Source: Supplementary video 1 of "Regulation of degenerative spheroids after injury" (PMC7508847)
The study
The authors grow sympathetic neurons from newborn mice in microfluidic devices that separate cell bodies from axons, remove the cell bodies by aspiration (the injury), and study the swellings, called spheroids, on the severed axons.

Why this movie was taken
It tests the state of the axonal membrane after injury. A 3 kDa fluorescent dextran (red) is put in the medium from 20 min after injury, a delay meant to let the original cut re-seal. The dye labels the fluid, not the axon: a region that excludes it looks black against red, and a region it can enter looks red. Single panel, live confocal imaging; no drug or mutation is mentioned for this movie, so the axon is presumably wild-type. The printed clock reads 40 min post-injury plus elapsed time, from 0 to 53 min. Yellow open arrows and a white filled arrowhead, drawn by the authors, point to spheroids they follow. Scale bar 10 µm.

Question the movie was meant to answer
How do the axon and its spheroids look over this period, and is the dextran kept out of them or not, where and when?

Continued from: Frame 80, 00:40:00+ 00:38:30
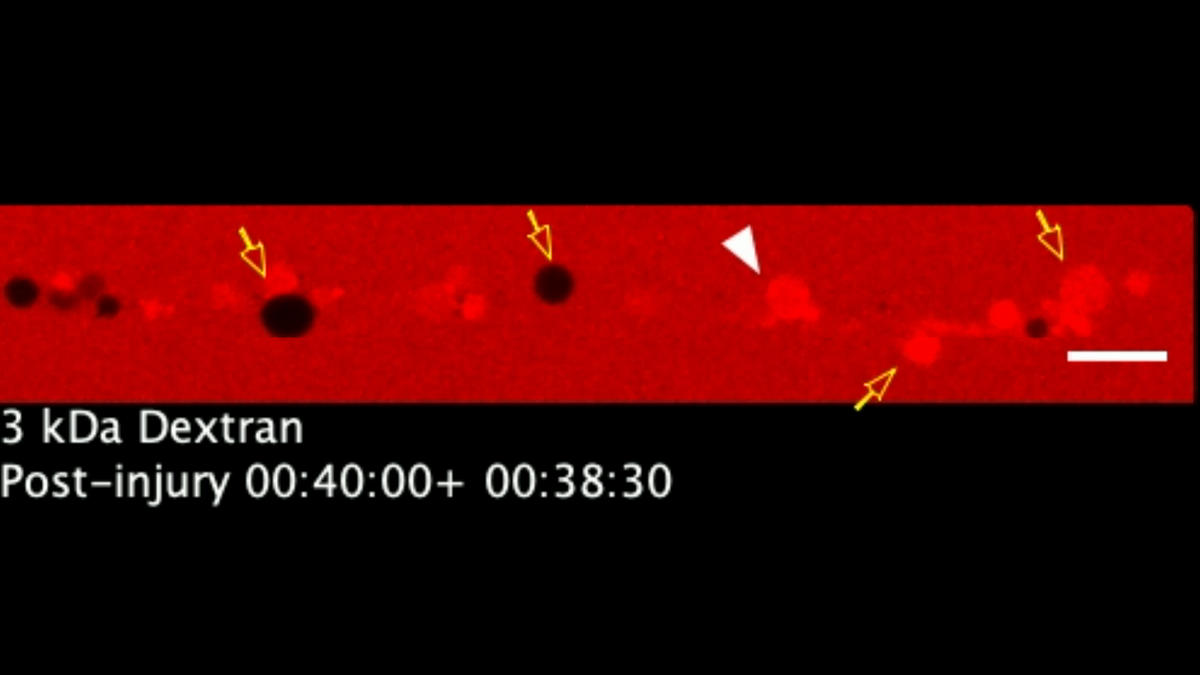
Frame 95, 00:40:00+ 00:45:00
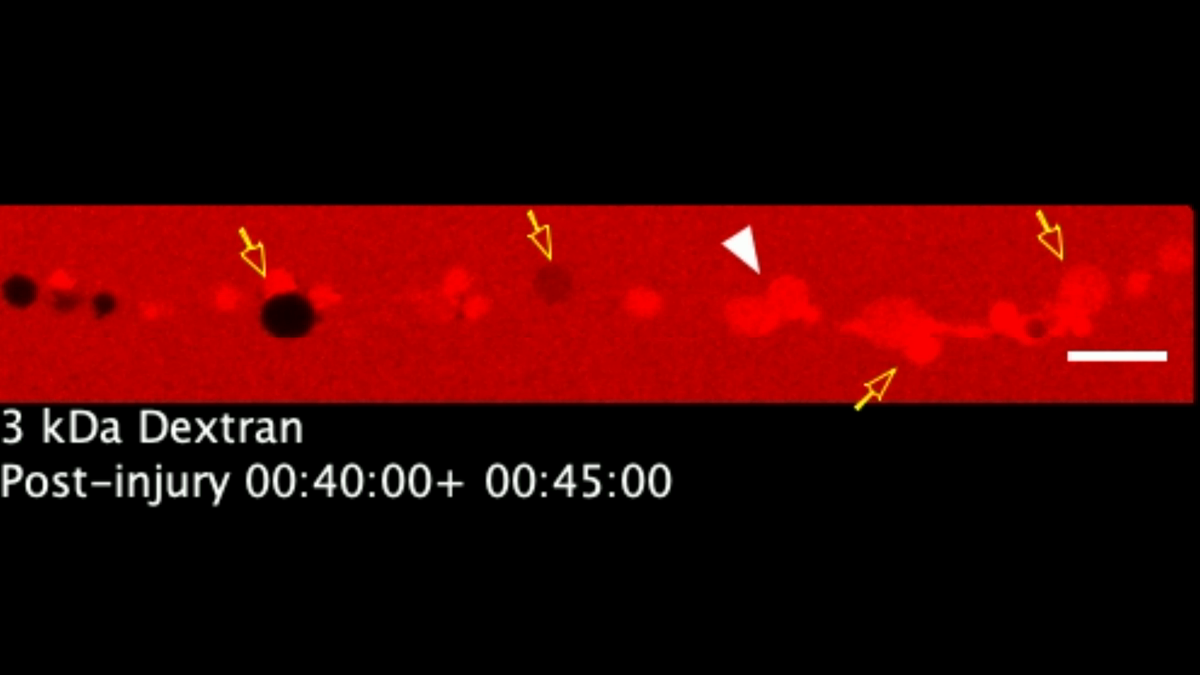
The middle arrowed spheroid, sealed until about 78 minutes after injury, loses its barrier through a slow leak. It lightens evenly from about 38:00, is roughly half filled by 42:00 and about three-quarters filled at 45:00. Its round outline stays about 4 µm across, so it neither shrinks nor bursts. By a rough diffusion estimate, one or a few nanometre-scale pores could admit dye at this rate. It had swollen steadily while sealed and stopped growing as the leak began, as expected if small pores also relieve osmotic swelling, though that is a guess. Unlike the two large spheroids before it, it shows no abrupt second step, so a small leak need not lead to rupture.

The isolated sphere, both ovals and the body at the far right end, which had faded to the level of the medium, now brighten above it. Focus loss or shrinkage alone could not do that, so they had filled with dextran, which probably bound their contents.

The dark partner of the pair near the rightmost arrow, now reduced to a core about 2 µm across or less, fills slowly and is ringed by brighter material. The far-left sphere that was paling reaches the level of the medium by about 42:00. The arrowed cluster's large lower body and two other far-left spheres still exclude dye.

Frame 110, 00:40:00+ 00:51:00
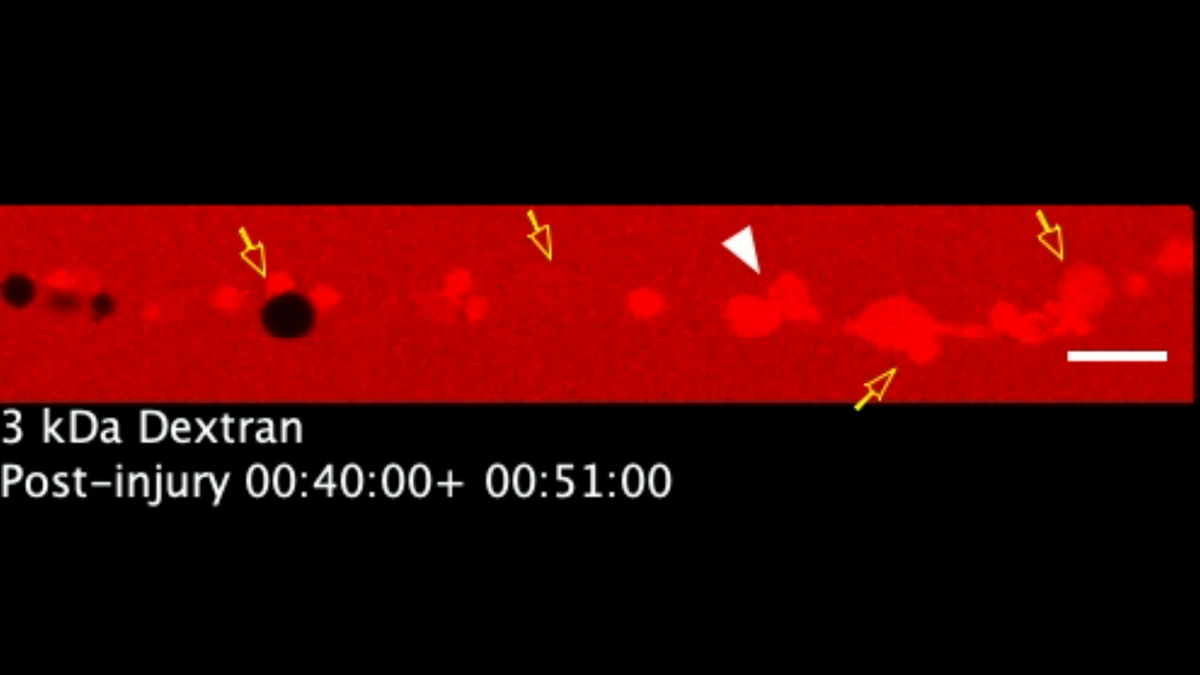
The middle arrowed spheroid finishes equilibrating and can no longer be told apart from the medium by about 48:00 to 49:00. It approaches that level along a smooth curve with no sudden step, as dye would if it entered by diffusion through a roughly constant set of small pores, without a later rupture. The curve fits better if it is heading somewhat above the medium than if it is levelling off at it, so some binding to the contents probably accompanies entry here too. The isolated sphere, both ovals and the body at the far right end, which filled earlier, end up clearly brighter than the medium, consistent with continued binding, although the brightest bodies reach the limit of the display and cannot be compared.

The small dark core of the pair near the rightmost arrow also fills, passing the level of the medium at about 46:30, more than half an hour after the sphere touching it opened.

The arrowed cluster's lower body, about 5 µm across, still excludes dextran 91 minutes after injury, although smaller compartments touching it are filled. Two small spheres at the far left also remain dark, so sealed membranes persist at both ends of the size range.

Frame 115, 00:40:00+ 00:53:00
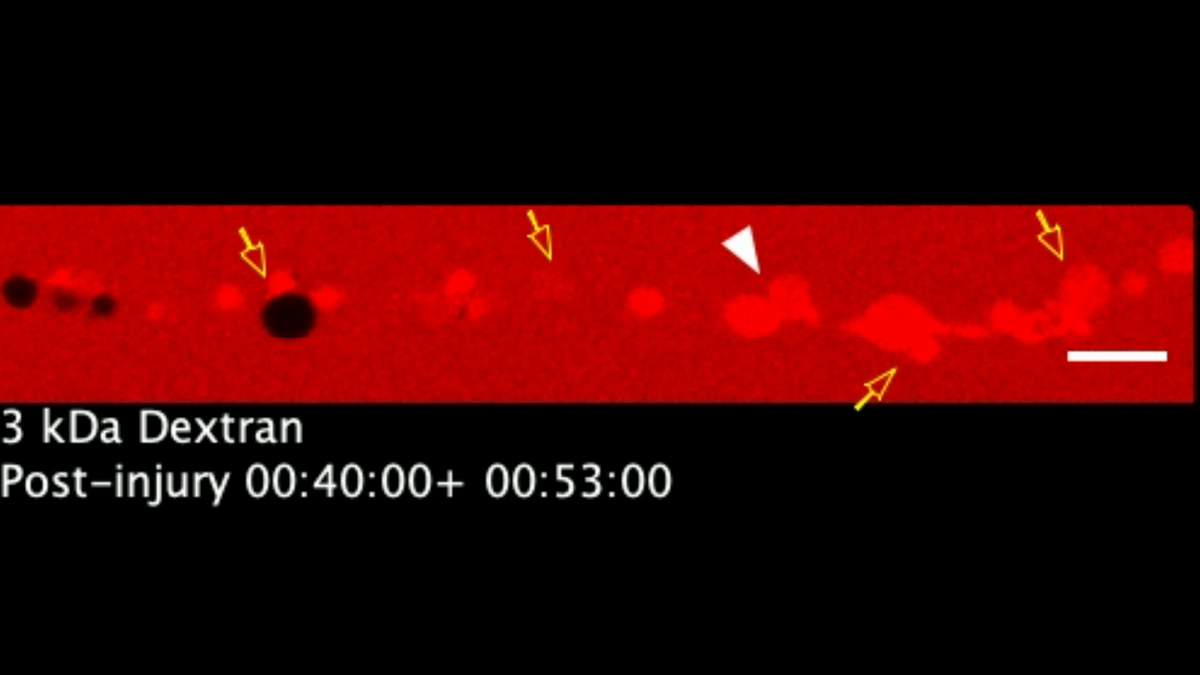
No further compartment visibly opens in these last two minutes, so the axon ends as a patchwork of sealed and permeable spheroids 93 minutes after injury. The arrowed cluster's lower body still excludes dextran while its filled neighbours touch it, as do the two dark spheres at the far left, about 3.4 and 2.2 µm across. A blurred body between those two stays partly dark without progressing, so it may be thin or out of focus as easily as slowly leaking.

The middle arrowed spheroid rises several percent above the medium, a small but consistent change that fits binding of dextran to its contents.

Overall, spheroids formed and grew while sealed, then most lost their barrier, slowly or abruptly, and usually kept their shape. Many failed individually, but one set of separated bodies began to leak within a minute or two of each other. The survivors all lie toward the left, yet small spheres there failed by 25:00, so this was no simple wave along the axon. Local differences in calcium load, membrane tension or repair probably set each spheroid's timing. In cut sensory axons, swellings form without external calcium but need it to lose their dextran barrier [PMC8612704].

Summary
These sympathetic axons, or possibly a single one, have lost their cell-body supply. In cut sensory axons, such loss leads over hours to energy failure, calcium entry and then loss of the membrane barrier [PMC8612704]; this movie reports only the last. At 40 minutes after injury (clock 0:00) the axon is already beaded with spheroids that exclude dextran. Several grow or round up while sealed. The middle arrowed one widens from about 2 to 4 µm over 36 minutes, so growth does not need a dextran-sized hole; ions and water, axoplasm from the fading shafts, or fusion of neighbours at the arrowhead probably fill them.

Barriers then fail locally. A tiny swelling has probably leaked by 6:00, a small sphere fills at 6:30 and the large lower arrowed spheroid at 7:30, both abruptly. The rightmost arrowed spheroid (from 8:00) and the middle arrowed one (38:00 to about 48:00) admit dye gradually, probably through small pores. Four separated bodies begin slow leaks together between 20:00 and 21:30. Two large spheroids lighten first, then fill abruptly at 36:30 and 37:30. Most keep their shape, though the lower arrowed one slowly narrows from 5 to 4 µm, and most filled ones become brighter than the medium, probably because dextran binds their contents. By 53:00 most spheroids are permeable, but the leftmost arrowed cluster's lower body and two far-left spheres remain sealed.

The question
Dextran is kept out of every marked spheroid at 0:00, then enters most spheroids between about 6:00 and 48:00, either within a minute or over many minutes. The frames at 0:00, 7:30, 26:00, 38:30 and 53:00 show this sequence. The movie answers clearly that spheroids form and enlarge before this barrier fails, and that failure is local and mostly asynchronous. It answers only partly for the thin shafts, whose contrast is too weak, although one short bead fills at 15:00 and a longer segment brightens by 38:30. It does not show the cause or pore size, and with one field and no uninjured control it cannot show how typical this is.

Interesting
1. Filled spheroids outshine the medium, and slowly filling ones generally pass its level without levelling off. Dextran probably binds exposed proteins or membranes while it enters (brightening fairly sure, binding moderately). Dextran washout, photobleaching recovery and an unrelated inert dye would test this.

2. Entry is gradual in some spheroids and abrupt in others, and two lighten before filling abruptly, one of them for about five minutes. Small pores may sometimes widen into larger openings (two speeds and early lightening fairly sure, progression tentative). Two-colour dextrans of different sizes, imaged every second, should show small dye entering first.

3. Four bodies spread over about half the field begin slow leaks almost together, near 20:00 to 21:30, while others between and beside them stay sealed. A shared trigger or a connected axon interior could explain this (shared onset fairly sure despite a brief focus change at 22:00, cause tentative). Calcium imaging with dextran, and a cytosolic marker in a single axon, would tell these apart.

4. Sealed spheroids touch leaky ones for many minutes; the arrowed cluster's lower body stays dark to 53:00 beside filled neighbours. Constricted or resealed necks may isolate compartments and protect some of them, although bodies that appear to touch may merely overlap (separate failure fairly sure, sealed necks tentative). Photobleaching cytosolic GFP in one spheroid would test exchange with the next, and electron microscopy of the same axon would show the necks.

